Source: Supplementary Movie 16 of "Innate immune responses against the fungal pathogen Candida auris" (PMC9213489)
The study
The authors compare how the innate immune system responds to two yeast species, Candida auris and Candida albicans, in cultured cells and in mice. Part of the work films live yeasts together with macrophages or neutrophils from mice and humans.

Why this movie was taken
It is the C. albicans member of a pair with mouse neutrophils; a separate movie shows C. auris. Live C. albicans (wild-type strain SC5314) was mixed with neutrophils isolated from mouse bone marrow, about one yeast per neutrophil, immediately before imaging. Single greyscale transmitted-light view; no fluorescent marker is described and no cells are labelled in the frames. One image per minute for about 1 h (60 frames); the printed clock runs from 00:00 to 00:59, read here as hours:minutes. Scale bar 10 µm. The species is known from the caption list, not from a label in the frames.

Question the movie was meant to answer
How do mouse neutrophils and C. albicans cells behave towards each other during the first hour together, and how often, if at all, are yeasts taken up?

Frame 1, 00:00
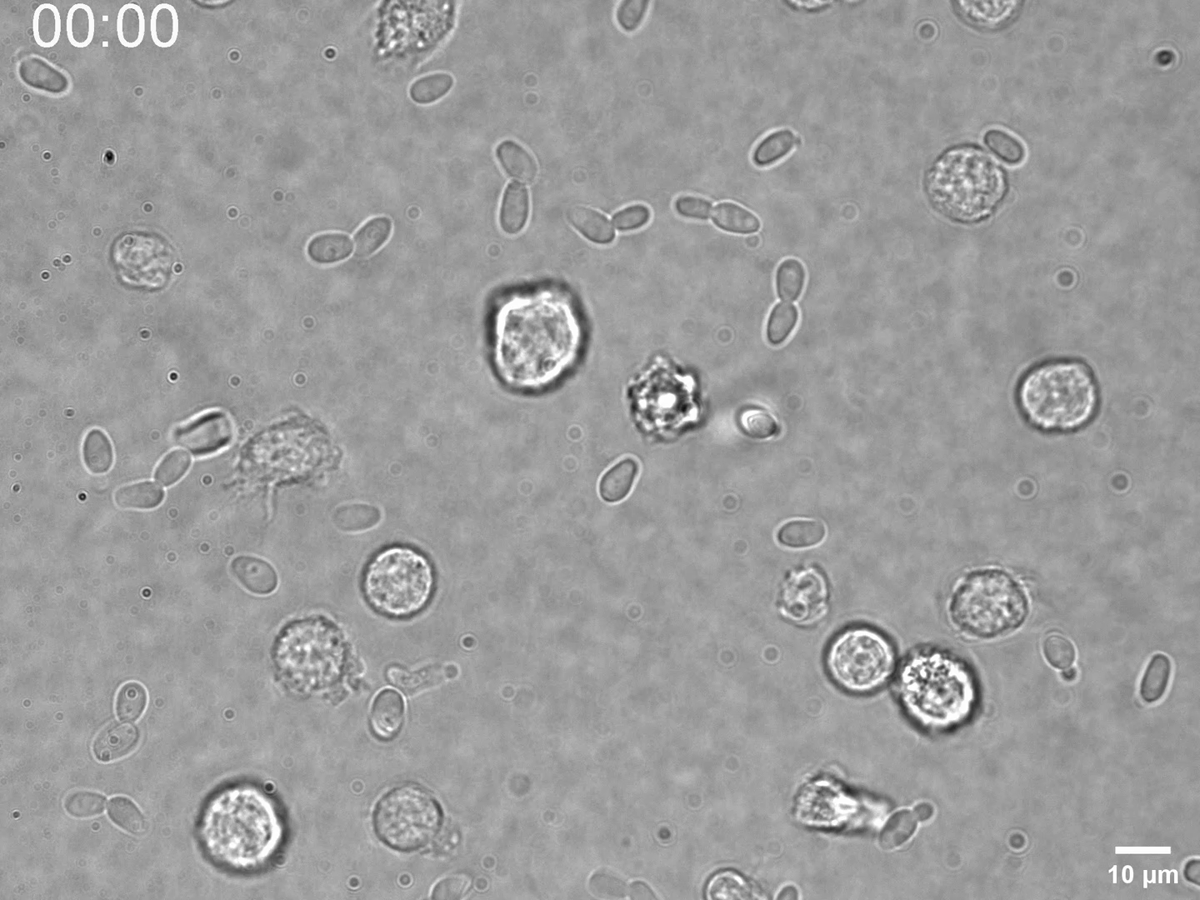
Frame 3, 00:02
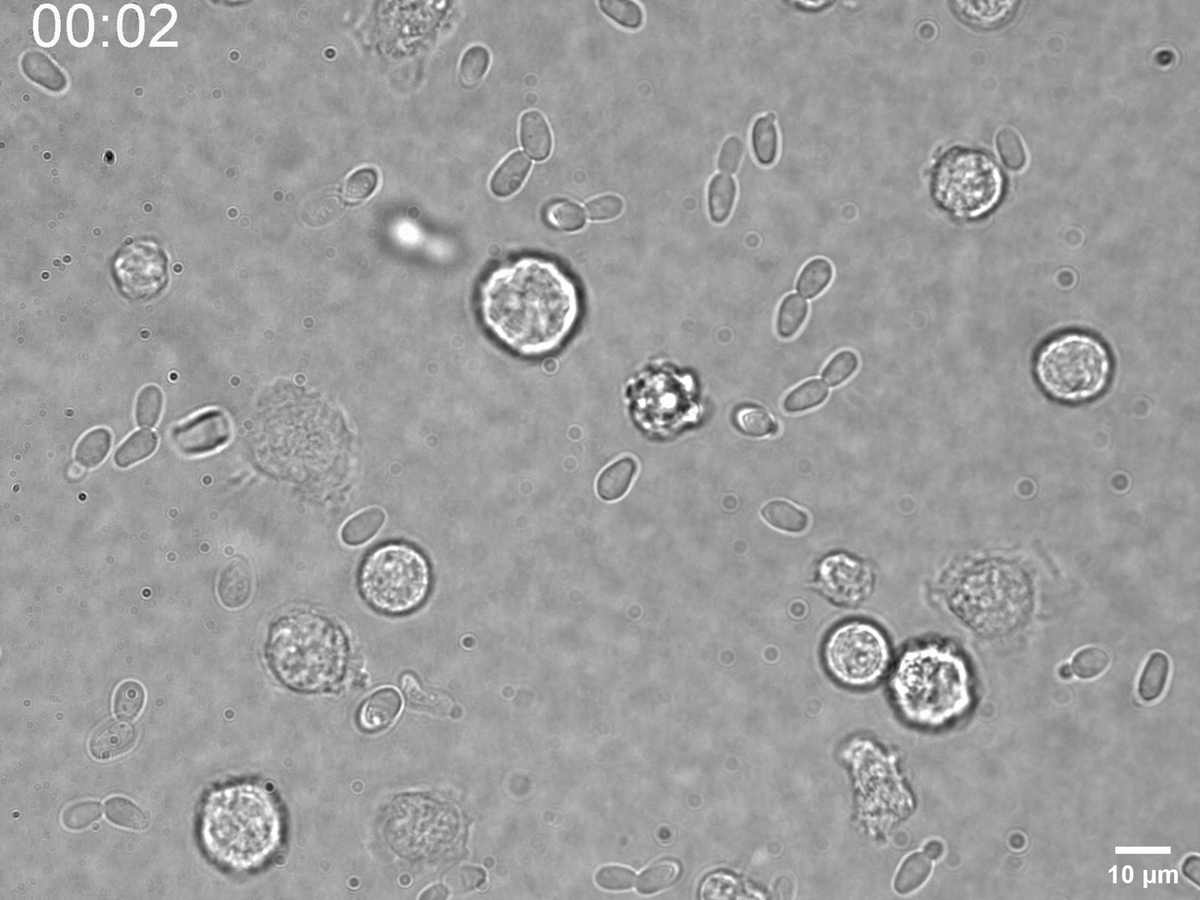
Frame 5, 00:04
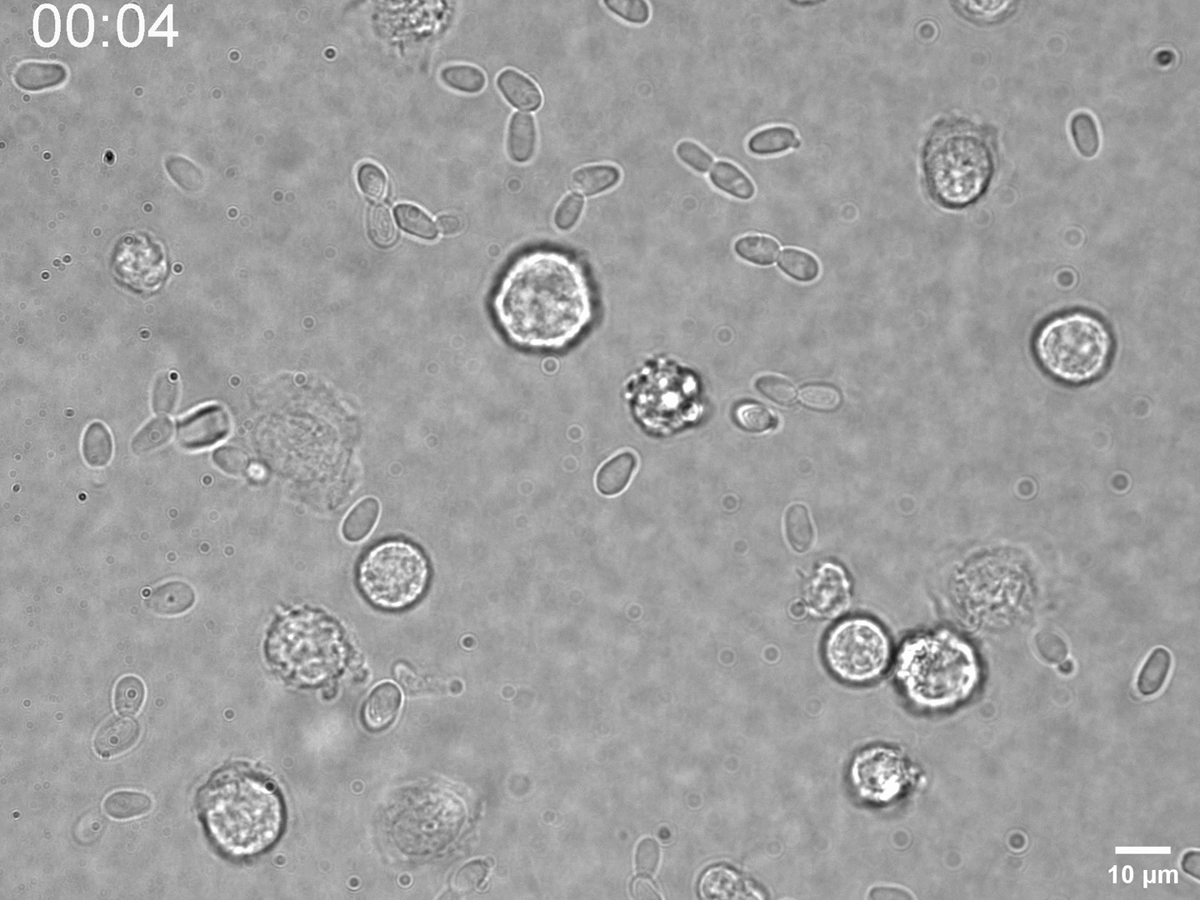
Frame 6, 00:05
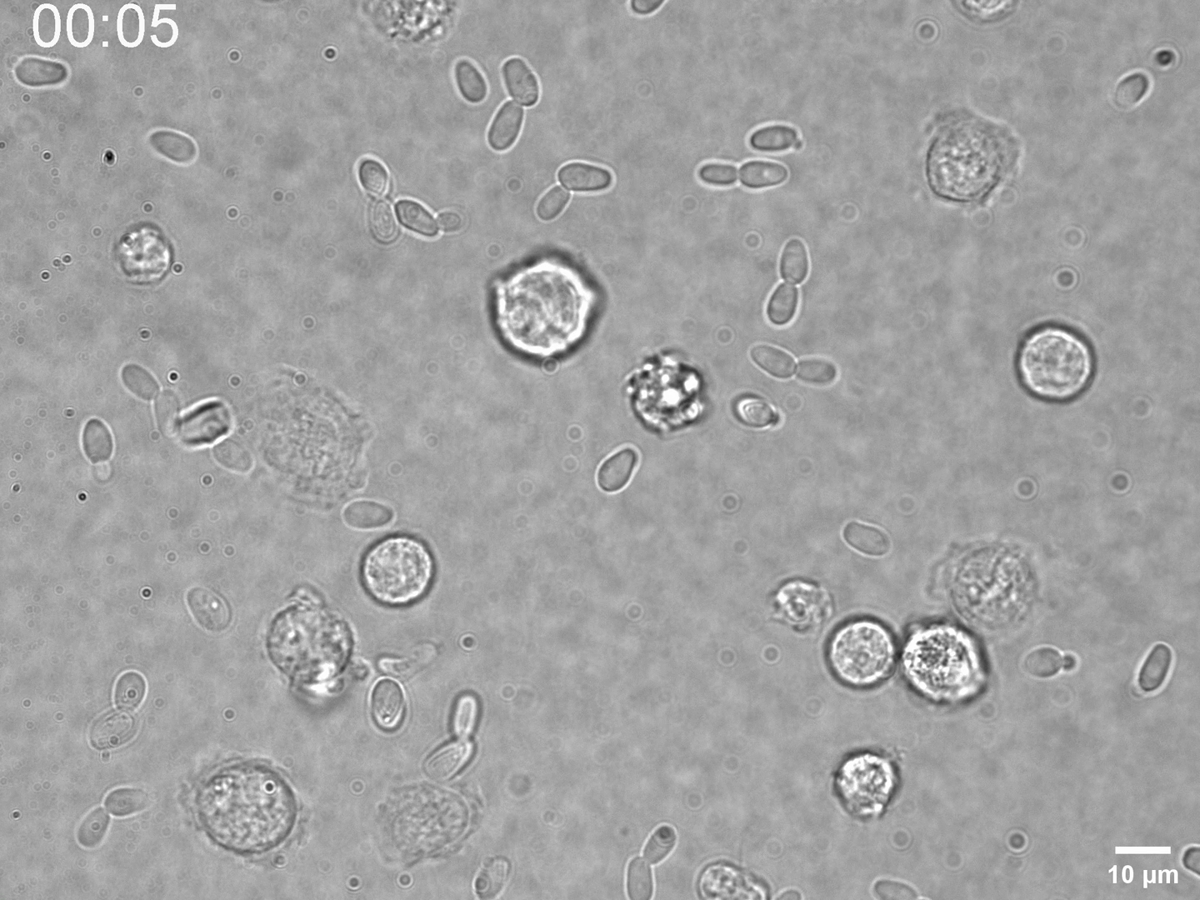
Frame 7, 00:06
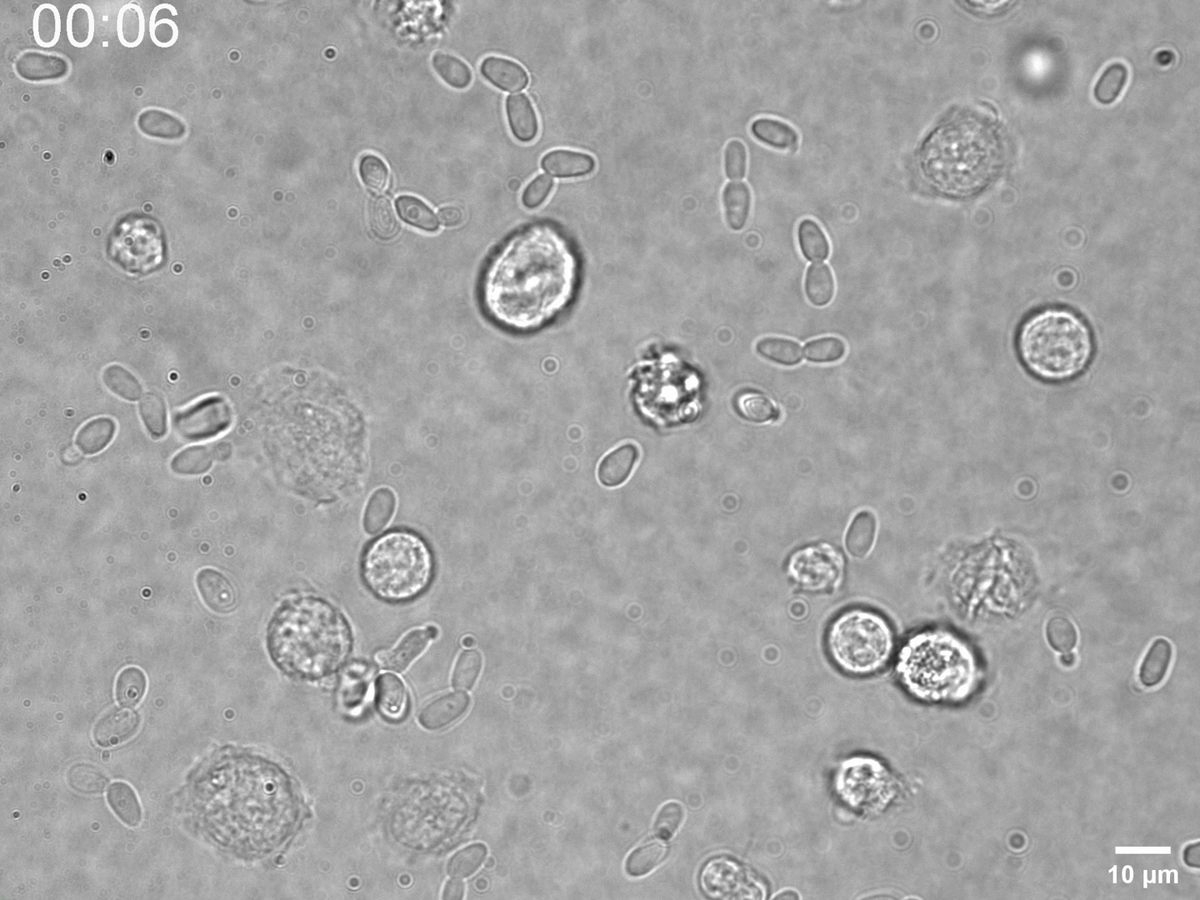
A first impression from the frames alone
Yeasts listed as C. albicans only bud for an hour: possible exchange of species labels. Frames: followed yeasts stay ovoid, pivot, form pairs and chains and make new buds, but none makes a clear germ tube in 59 min. The one bent, tube-like body has the same length at the start. Established knowledge: SC5314 germinates readily at body temperature in serum, whereas C. auris forms no true hyphae. Earlier notes report germ tubes and heavy uptake in the companion film listed as C. auris. Inference: the two labels may be exchanged. The alternative is a cool or serum-free medium, which could remove both germination and opsonin-dependent uptake at once, but the companion film argues against this if it used the same medium. One caution: by the printed bar these yeasts are about 8 µm long with their halo, which is large for C. auris.

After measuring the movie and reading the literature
Listed species look swapped in six fungus movies
A movie listed as Candida albicans with mouse neutrophils shows only budding yeast, and the paper's own Figure 2 prints the same footage as Candida auris; the listed species also look exchanged in all five other movies checked, four of them backed by a figure match.

What could not be tested comes first. No acquisition record or sequencing was available, and the companion film, Movie 15, could not be matched to the SC5314 panel of Fig. 2i.

Candida albicans SC5314 in tissue-culture medium at 37 °C usually starts germ tubes within an hour; Candida auris typically goes on budding (established knowledge). The movie listed as C. albicans with mouse neutrophils shows only budding at the four frames examined closely: ovoid yeasts, pairs, short chains, small buds, and no clear germ tube. The single bent body stays about 70 px long from first frame to last. The observation holds.

The companion film listed as C. auris shows what is missing. Yeasts bear tubes by 00:21 and one tube reaches about 17 µm on the printed bar by 00:29. The inversion recurs with mouse macrophages (Movies 11, 12) and human neutrophils (17, 18): germ tubes in 3 of 3 films listed as C. auris and in 0 of 3 listed as C. albicans, at the frames viewed. One unsuitable dish would not explain that.

The paper's figures identify the footage. The Fig. 2i panels labelled BJCA001, the C. auris strain, are this movie: 8 of 8 leukocytes at 30 min and 5 of 5 at 60 min superimpose with 5.2 and 3.3 px error, against 188 and 90 px for the best 0.1% of random layouts. Supplementary Fig. 6g labels Movie 18 footage BJCA001 and Movie 17 footage SC5314, with errors below 7 px. Fig. 2f does the same for Movies 12 and 11, less securely: Movie 12 fits on four leukocytes picked after two failed attempts, Movie 11 with errors up to 31 px. So the list opposes the figures for 5 of 6 opened movies, three of them tightly.

That the list is wrong, not the figures, is inference: figure labels agree with germ-tube biology and with the plotted uptake, which I did not recount.

One measurement points the other way. These yeasts are about 8.9 µm long by the printed bar, large for C. auris. The Supplementary Fig. 6g bar implies a scale 1.67 times different, which would make them about 5.3 µm, but the Fig. 2i and 2f bars agree with the movie. The size puzzle is unresolved; it does not affect the landmark match.

The exchange is therefore supported as a cataloguing error. Low neutrophil engagement of C. auris was already reported (PMC6106086), and nothing here changes the paper's conclusions. It matters to people who reuse the movies. One search found no correction. Movies 1-10, 13 and 14 remain unchecked.

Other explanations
1. Movie 16 really is SC5314 held in yeast form by a cool or serum-free medium. For: size; the mouse neutrophil medium was not found. Against: Fig. 2i prints the footage as BJCA001; the split runs the same way in 3 of 3 pairs; Methods give 37 °C. About 0.01-0.02.
2. The list is right and the figures and plots are exchanged. Against: germ tubes in 3 of 3 films listed as C. auris; an independent laboratory reports low neutrophil engagement of C. auris (PMC6106086). About 0.01.
3. The germinating cells are the heritable filamentous form of BJCA001. Against: in Movie 15 the yeasts are round or ovoid at the start and bear tubes by 00:21, whereas that form is a heritable switch triggered by passage through a mammal; figure labels also contradict it. Below 0.01.
4. Vertical or out-of-focus germ tubes missed in Movie 16. A few bright end-on outgrowths exist and cannot be measured; no lateral tube was seen at 4 frames. This would not touch the figure match.

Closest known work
PMC9213489 (source; passages and figures opened): Fig. 2i shows this footage as C. auris; the list contradicts it.
PMC6106086 (Johnson 2018; passages opened), nearest independent paper: at 1 h about 15% of human neutrophils engaged C. auris versus 50% for C. albicans, with time-lapse. Same: C. auris is ignored. Differs: human cells, labelled fungi in mixed culture.
PMC8265655 (abstract only): C. auris mannosylation contributes to neutrophil evasion.
Left as new: only the mismatch between list and figures; no new biology.

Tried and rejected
First automatic segmentation picked up the clock digits; discarded. The second gave usable outlines for Movie 16 early frames only; Movie 16 late frames and the other films gave partial or too few objects (Movie 12 none), so no size comparison between species is claimed. Fig. 2f/Movie 12 failed with five landmarks twice (residuals up to 187 and 194 px) and fitted only when reduced to four leukocytes, chosen after the misfit. Fig. 2i SC5314 could not be matched to Movie 15 by eye. The x100 bar idea is contradicted by the bars in Fig. 2i and 2f. Uptake was not counted in any movie. Supplementary Fig. 6h,i show overlapping human-neutrophil uptake for the two species, so uptake there cannot tell them apart.

